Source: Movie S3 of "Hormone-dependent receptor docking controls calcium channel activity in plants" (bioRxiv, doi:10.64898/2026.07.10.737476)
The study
The authors ask how the auxin receptor AFB1 is linked to rapid calcium entry in Arabidopsis thaliana roots. They use an engineered receptor, ccvAFB1, which responds only to a synthetic auxin, cvxIAA, and not to natural auxin.

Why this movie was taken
To compare the positions of the receptor and a calcium channel in living root epidermal cells. Left, ccvAFB1-mScarlet (magenta, the receptor); centre, CNGC14-GFP (green, a plasma membrane calcium channel); right, merge. The two channels were imaged one after the other on a spinning disk microscope. The text cites the movie for 500 nM cvxIAA treatment, but its legend does not state the treatment; no addition during filming is mentioned. Frames are 2.5 s apart, with a printed clock from 0 to 122.5 s. Scale bar 5 µm.

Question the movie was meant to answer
Where are the receptor and the channel in these cells, how do their distributions compare, and do they change over time?

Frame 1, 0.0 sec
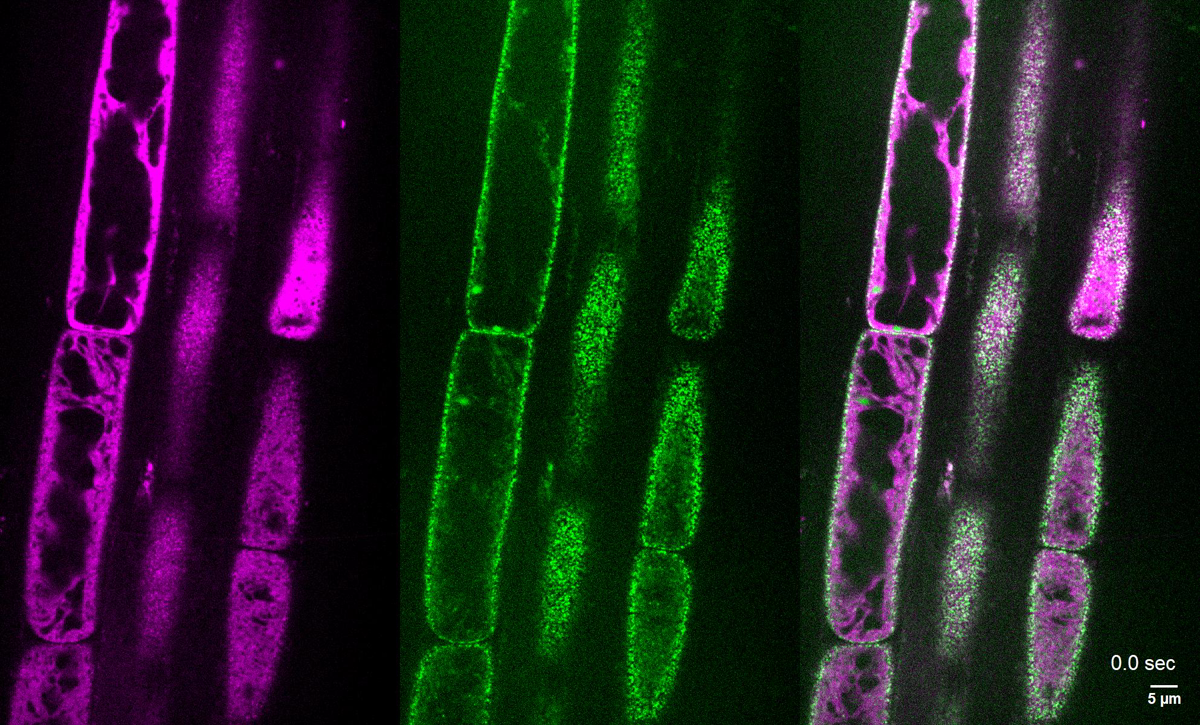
These are living Arabidopsis root epidermal cells, in which a thin layer of cytoplasm lies between the plasma membrane and large vacuoles. In earlier work, AFB1 was crucial for the rapid root response to auxin, and cngc14 mutants lacked the auxin-induced calcium transient (PMC10414970), but the link between receptor and channel is unclear. ccvAFB1 answers only cvxIAA, so this receptor can be activated without engaging the native ones. The movie tests whether receptor and channel share a location and whether either moves; it does not report calcium, and whether cvxIAA is present is not stated.

At the start, most ccvAFB1 is cytosolic, as known for AFB1 (PMC7048394): in cells cut through their middle, it fills the peripheral cytoplasm and the strands crossing the vacuole, and is excluded from vacuoles and small rounded compartments, probably organelles. CNGC14 instead outlines each cell as a beaded plasma membrane line and resolves into dense puncta where the plane grazes the surface. A few brighter internal bodies are probably organelles or endomembrane.

In the grazed cells, ccvAFB1 is not smooth: faint receptor foci rise above the cytosolic haze and tend to sit on the CNGC14 puncta, a match that vanishes if one pattern is shifted by 1–2 µm. Part of the receptor therefore probably already occupies the same membrane spots as the channel. This is co-localization at the resolution of light microscopy, not proof of binding.

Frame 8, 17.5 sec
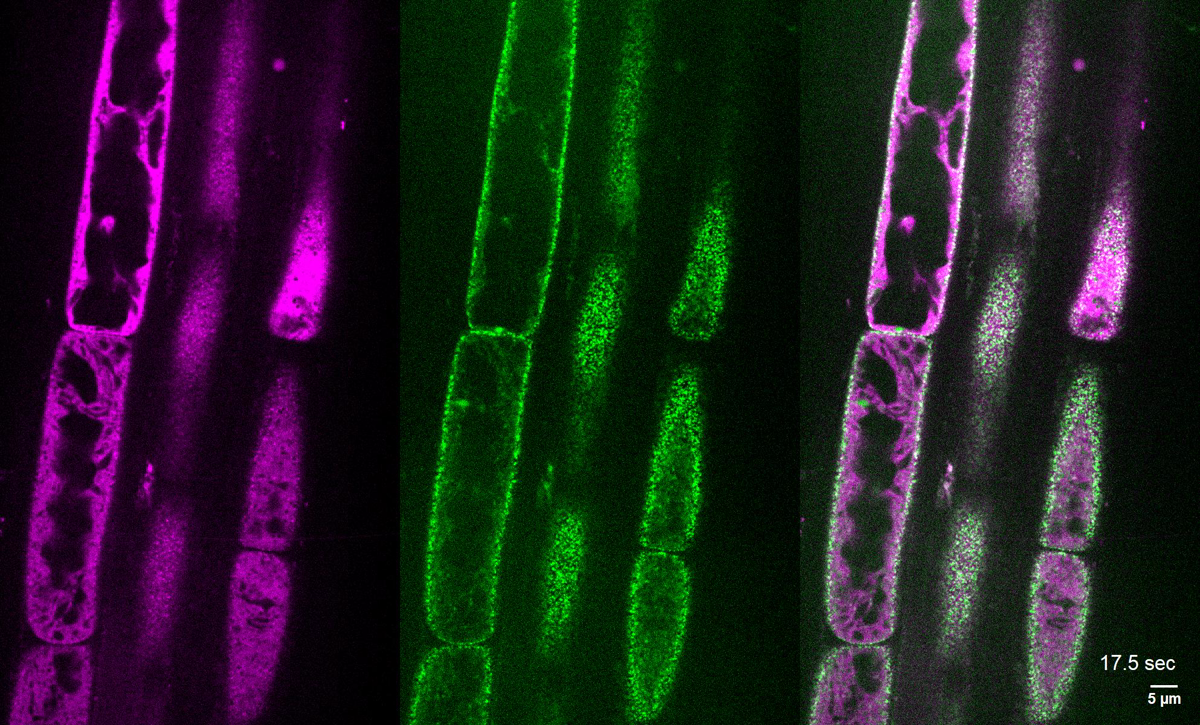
The cytoplasm is streaming while the overall split between receptor and channel holds. ccvAFB1 follows the moving cytosol: in the upper large cell, a strand crossing the vacuole thins and fades from the optical plane over about 17 s, while a rounded knob of receptor-filled cytoplasm enlarges near its far end. In the cell below, the fine strands at the upper end are also rearranged. Actomyosin, which drives streaming in plant cells, probably remodels these strands, though some could simply be moving through the focal plane. The knob therefore reads as cytoplasm on the move, not as receptor clustering.

At the cell surface, by contrast, the CNGC14 puncta largely hold their places, and the fainter ccvAFB1 foci still coincide with them. This points to fairly immobile membrane sites beneath a flowing cytosol.

The bright channel body near the lower corner of the upper cell dims and flattens against the side wall without vanishing, while the one on the side wall of the cell below keeps its brightness and place. A faint CNGC14 spot coincides with the knob, probably endomembrane carried within it.

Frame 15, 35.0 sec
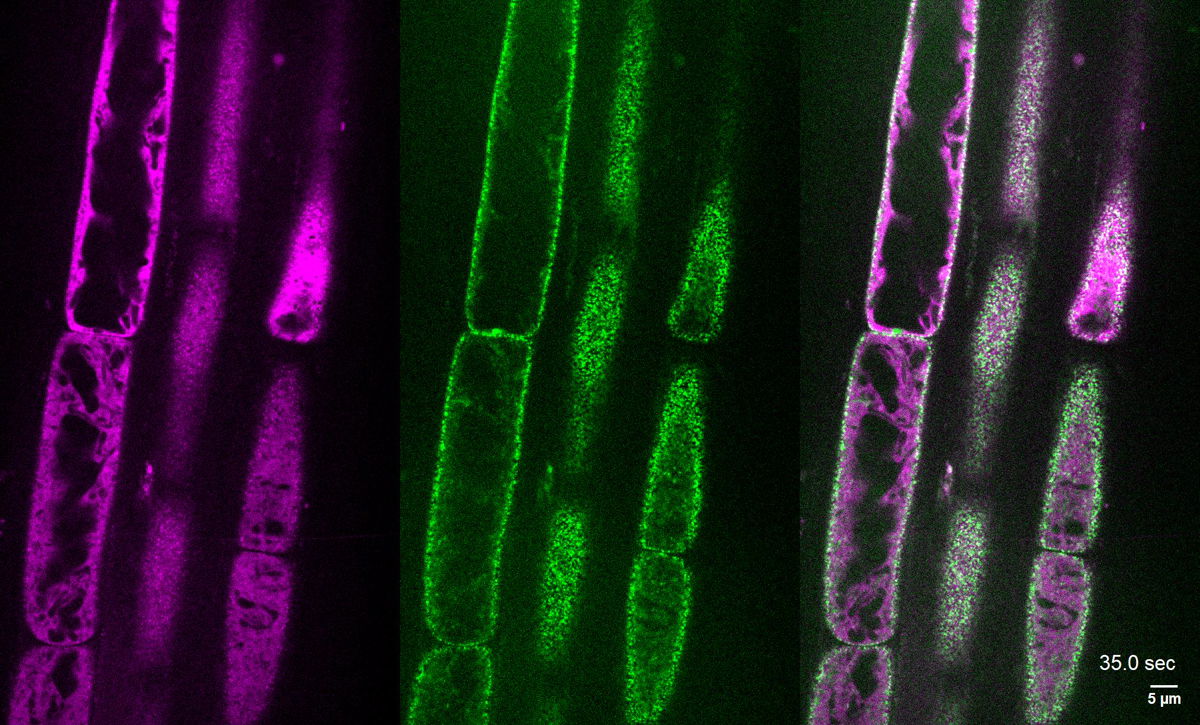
Streaming keeps reshaping the receptor-filled cytoplasm, while the plasma membrane pattern of CNGC14 holds. In the upper large cell, the ccvAFB1 knob joins the cytoplasm along the side wall and shrinks to a small bump within about 10 s. This supports reading it as a passing cytoplasmic bulge rather than a receptor cluster. Over the same period, the forked strand higher in that cell loses its bridge across the vacuole, leaving a stub on one side and thicker, hole-filled cytoplasm on the other. Fine strands gather at its lower corner. Actomyosin-driven flow and movement of strands out of the focal plane probably both contribute.

In the brightest neighbour, small receptor-free spaces at the cell end give way to one larger dark space, probably a vacuole lobe shifting into the plane.

CNGC14 keeps its beaded outline and its surface puncta, which ccvAFB1 foci still share. Its faint spot at the knob fades with the knob, and the body near the lower corner of the upper cell is lost. The body on the side wall of the cell below dims but stays at the same spot, so it is tethered or slow-moving rather than swept along by the stream.

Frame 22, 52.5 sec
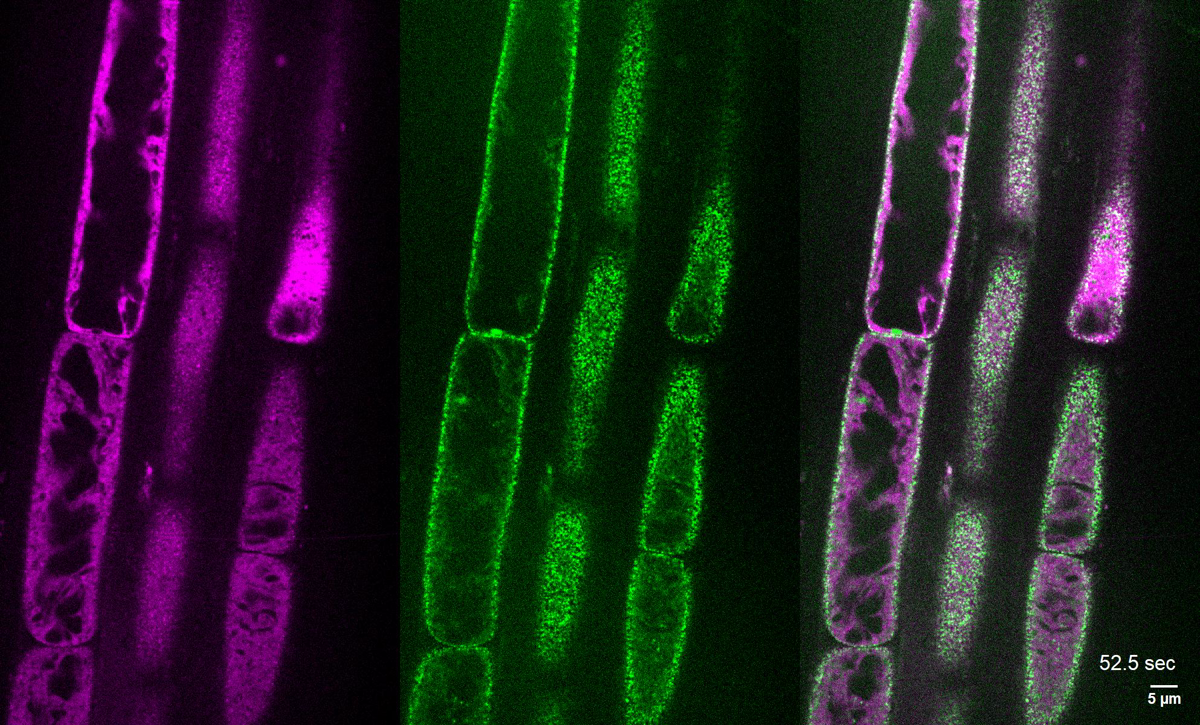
Vacuole lobes and cytoplasm keep changing shape around each other, and this still accounts for the visible ccvAFB1 movement. In the upper large cell, the fan of fine receptor-filled strands at the lower corner merges within about 10 s into one thicker strand with a small swelling, which then persists. A faint CNGC14 signal appears within this strand, so it probably carries endomembrane. Actomyosin probably bundles or pulls these strands together. The remnant of the earlier knob on the opposite wall flattens further.

In the cell below, the upper vacuole lobe widens, and rounded lobes replace the tangle of strands at its lower end. In the right-hand file, small receptor-free gaps at one cell end give way to larger dark spaces beneath a thin curved dark line, probably vacuole lobes entering the focal plane.

The plasma membrane pool of CNGC14 does not follow these rearrangements: its beaded outline and dense puncta persist, still matched by fainter ccvAFB1 foci at the surface. A bright channel-channel body at the end wall between the two large cells also persists. It lies on the upper cell's side, in an oval gap in that cell's receptor-filled cytoplasm, so it is probably an organelle that excludes the receptor rather than a dense patch of membrane; its own autofluorescence cannot be excluded.

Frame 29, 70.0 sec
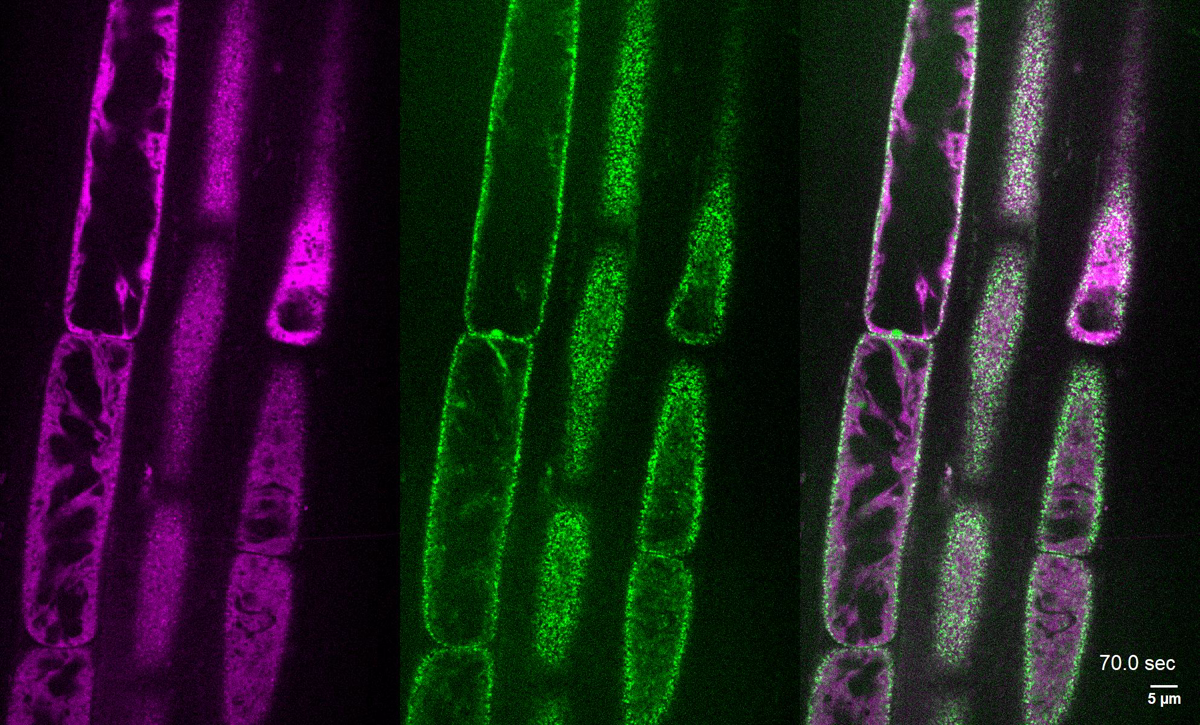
Cytoplasmic remodelling continues, and a channel-rich structure now stands out inside one cell. In the upper large cell, the ccvAFB1-filled swelling at the lower corner moves inward and becomes a spindle held by fine threads across the vacuole. This suggests a bead of cytoplasm under tension, probably from actomyosin-based pulling. The faint CNGC14 spot travels with it, so endomembrane probably rides in these pockets.

In the cell below, a faint CNGC14 filament just beneath the end wall brightens within about 5–8 s into a clear streak, which reaches about 6 µm by the end. It follows a receptor-filled strand bordering the upper vacuole lobe, but the receptor is not enriched along it. It is probably endomembrane within the strand. The bright body at the end wall is an unlikely source, because it lies on the other side of the wall, in the upper cell.

In the brightest neighbour, the receptor-free space at the cell end widens steadily, consistent with a vacuole lobe expanding or moving into the plane.

CNGC14's beaded outline and surface puncta persist, with ccvAFB1 foci still on the puncta and no clear gain. The streak is a useful contrast: where CNGC14 is brightest inside the cell the receptor does not gather, so the surface match is specific to the membrane.

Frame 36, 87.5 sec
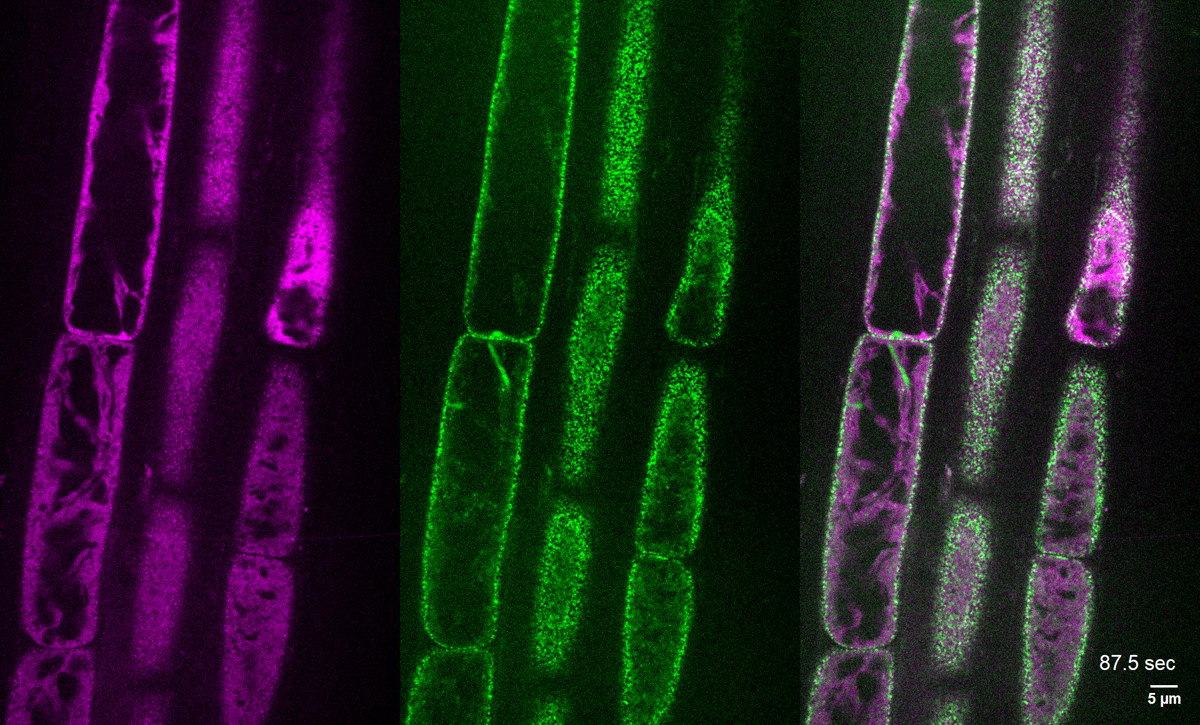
Streaming cytoplasm keeps remodelling, while CNGC14's channel-rich strand endures. In the upper large cell, the receptor-filled spindle gains a side link to the nearby wall about 10 s in, then opens into a thin triangular web. The faint CNGC14 spot remains beside it. This fits a cytoplasmic bead being drawn out along new strands, probably by actomyosin.

In the cell below, receptor-filled strands align lengthwise beneath the end wall, and the CNGC14 streak there brightens and lengthens from about 6 to 9 µm, its inner tip moving away from the end wall. It is therefore more than a passing body, probably endomembrane held and drawn out in a lasting strand. The bright body at the end wall belongs to the upper cell, so the streak is not an extension of it. The dimmer body on the side wall keeps its place, though its brightness fluctuates.

In the right-hand file, the large dark spaces and curved lines give way to scattered small gaps, so those vacuole lobes probably left the plane or changed shape.

CNGC14's outline and puncta hold. Most ccvAFB1 stays cytosolic, with its faint foci still on the surface puncta: turnover of cytoplasmic shape has not visibly altered how the two proteins are partitioned.

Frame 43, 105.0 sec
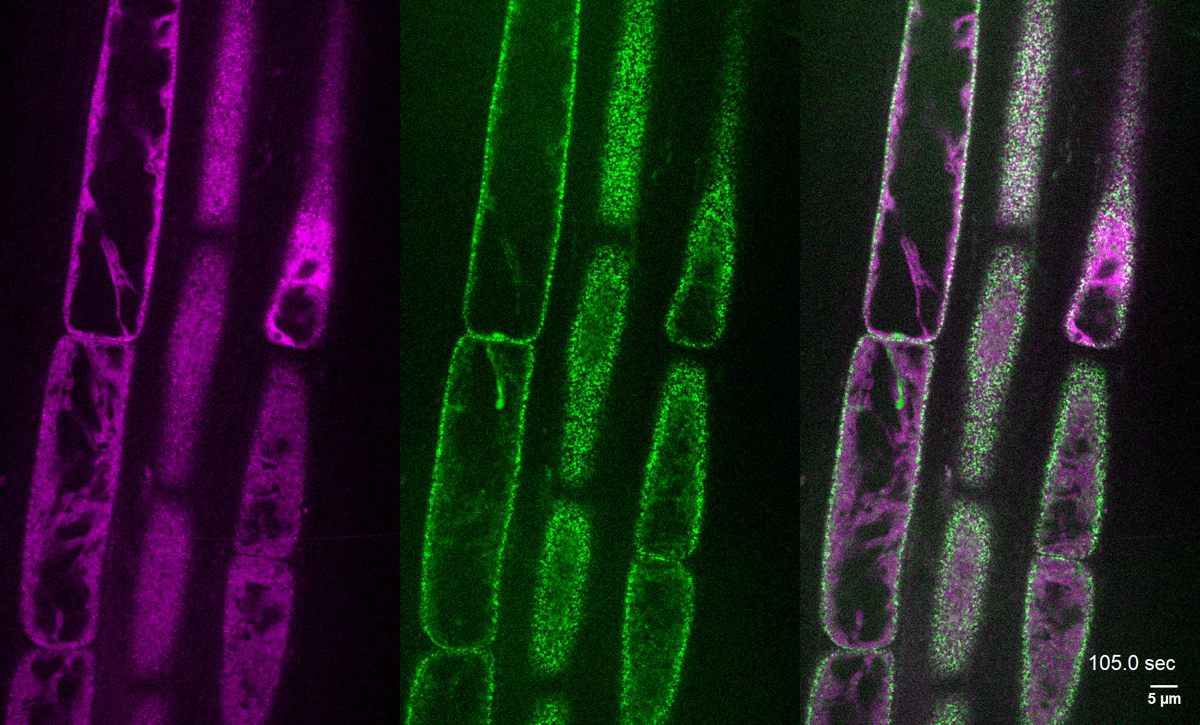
Streaming now stretches the receptor-filled web in the upper large cell into a long strand. The top of the web climbs about 7 µm away from the lower corner in 17.5 s, roughly 0.4 µm/s, toward a growing wedge of receptor-filled cytoplasm on the opposite side wall. Only a faint haze joins the two, so a thread may already span the vacuole, partly out of the plane. The faint CNGC14 signal moves and elongates with the web, strengthening the view that endomembrane travels inside these strands. Actomyosin pulling probably drives both: the speed is a little below the 0.6–1.5 µm/s measured for organelles in Nicotiana cells (PMC4591342).

In the cell below, the CNGC14 streak swings more lengthwise, its tip advances about 3 µm further from the end wall, and its signal concentrates there in a rounded, receptor-poor end. Channel-bearing membrane is probably collecting at the far end of the strand.

In the brightest neighbour, a ccvAFB1-filled bridge sharpens between the large vacuole lobe and a smaller space above. In the right-hand file, small gaps in the lower cell's upper end enlarge again, showing these changes are reversible.

CNGC14's outline and puncta persist, with ccvAFB1 foci still on them and no clear gain.

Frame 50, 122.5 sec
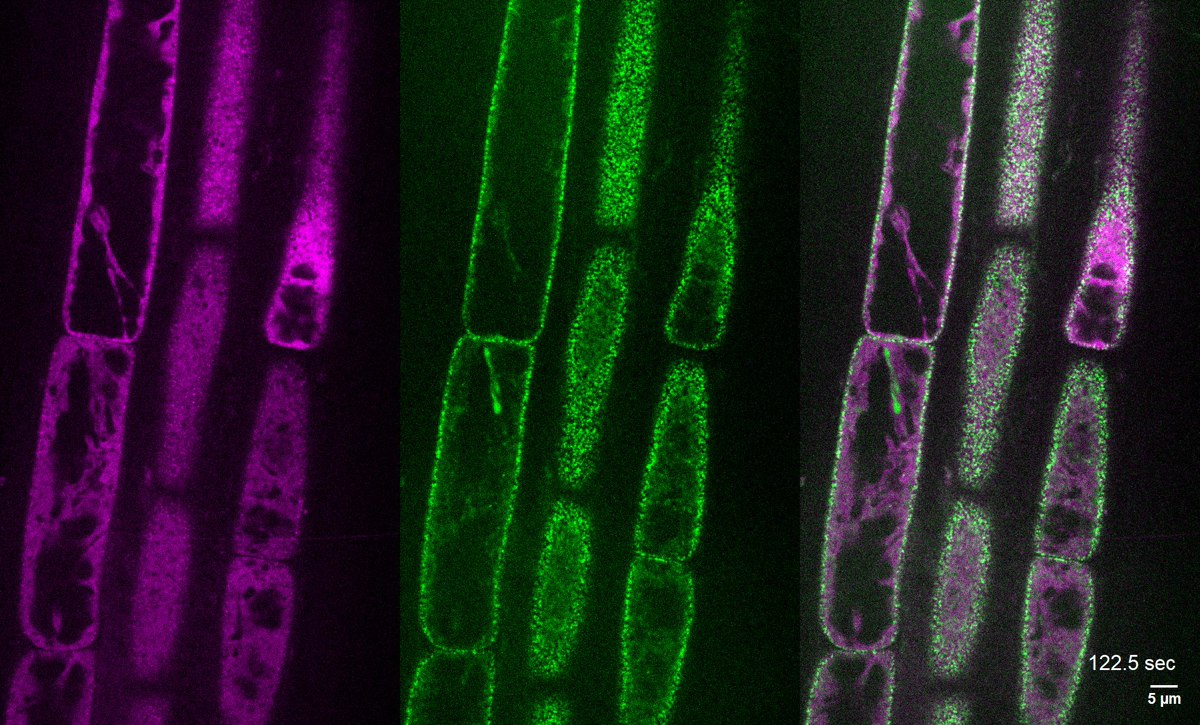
Cytoplasmic flow keeps stretching the receptor-filled strand in the upper large cell. Its looped head climbs about 6 µm more, at roughly 0.3 µm/s, and reaches the opposite side wall, while the web below thins into a long fork anchored at the near side wall and the lower corner. Faint CNGC14 signal lengthens along it, again fitting endomembrane carried by strands that actomyosin probably pulls.

In the cell below, a receptor-free space beneath the end wall rounds up and enlarges, probably a vacuole lobe. The CNGC14 streak beside it straightens, and its bright tip all but stops advancing. In the last 10 s or so, the channel-bright body on the upper cell's side of that wall fades. In the brightest neighbour, the ccvAFB1-filled bridge straightens and new strands subdivide the large vacuole space.

Over the whole movie, most ccvAFB1 stays cytosolic and most CNGC14 stays in dense plasma membrane puncta, but a minor receptor pool sits on those puncta from the first frame to the last. Its match with the channel declines in some grazed cells and not in others, so no net gain or loss is established. Any interaction would probably occur at these shared spots. Without a before-and-after comparison, the movie cannot say whether cvxIAA put the receptor there.

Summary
In these root epidermal cells, most ccvAFB1 fills the cytosol around and between vacuole lobes, while most CNGC14 lies in the plasma membrane, as a beaded outline in mid-plane and dense puncta where the plane grazes the surface. A smaller part of the receptor forms faint surface foci that tend to coincide with the CNGC14 puncta. This arrangement lasts from 0 to 122.5 s.

The cytoplasm meanwhile remodels continuously, probably by actomyosin. In the upper large cell, the strand bridging the vacuole at 0 s is lost by 35 s. A receptor-filled spindle hangs in the vacuole at 70 s, forms a web by 87.5 s and stretches at about 0.3–0.4 µm/s into a long, loop-headed strand by 122.5 s, with faint CNGC14 signal alongside. In the cell below, a CNGC14 streak is clear beneath the end wall from about 57.5 s, lengthens to roughly 12 µm and gains a bright tip.

Some surface-grazed cells gain dimmer CNGC14 centres, suggesting slow focal drift into the cells, so some apparent vacuole expansion may be drift. Receptor brightness falls by about a third in the lower mid-plane cell, most simply by bleaching.

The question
The bulk distributions differ, but they share the cell surface. In grazed cells, the fine patterns of receptor and channel correlate at about 0.3–0.5 and near zero when one is shifted by 1–2 µm. Bleed-through does not explain this, because the equally bright CNGC14 streak inside the cell has no matching receptor signal. The receptor is only about 15% brighter at the puncta, above a strong cytosolic haze. The match declines in two cells, holds in a third, and depends on focus and bleaching, so no real change is shown. The movie therefore supports shared membrane sites, stable over two minutes. It does not show binding, and with treatment unstated and no ligand-free comparison it cannot show that cvxIAA created the foci. Movie S2, with cvxIAA, shows ccvAFB1-mVenus surface foci, and in Movie S4 the receptor matches ARO2-GFP similarly, so the match is not unique to CNGC14.

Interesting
1. The CNGC14 surface pattern remains recognisable after 40 s, and the receptor foci more weakly so. In other work, several plant plasma membrane proteins form clusters whose size and movement the cell wall constrains (PMC6601011), so these may be comparable membrane domains. Uneven cortical cytosol could mimic part of the match. TIRF imaging with an unrelated membrane marker and free cytosolic mScarlet, with and without cvxIAA, would test this.

2. The CNGC14 streak lasts about 65 s and its tip moves away from the end wall before stalling. The bright body at that wall lies in the neighbouring cell, inside a gap in its receptor-filled cytoplasm, so it is not the streak's source. Both look like receptor-poor compartments; their identity is open. ER, plastid and vacuole-membrane markers, and fast z-stacks would help.

3. Cytoplasmic motion never visibly stops. This says little about calcium: for the Arabidopsis streaming myosin MYA2, 100 µM calcium lowered activity in vitro by only about 30% (PMC8873201). Imaging a calcium sensor alongside strand motion during cvxIAA addition would test whether the two are linked.

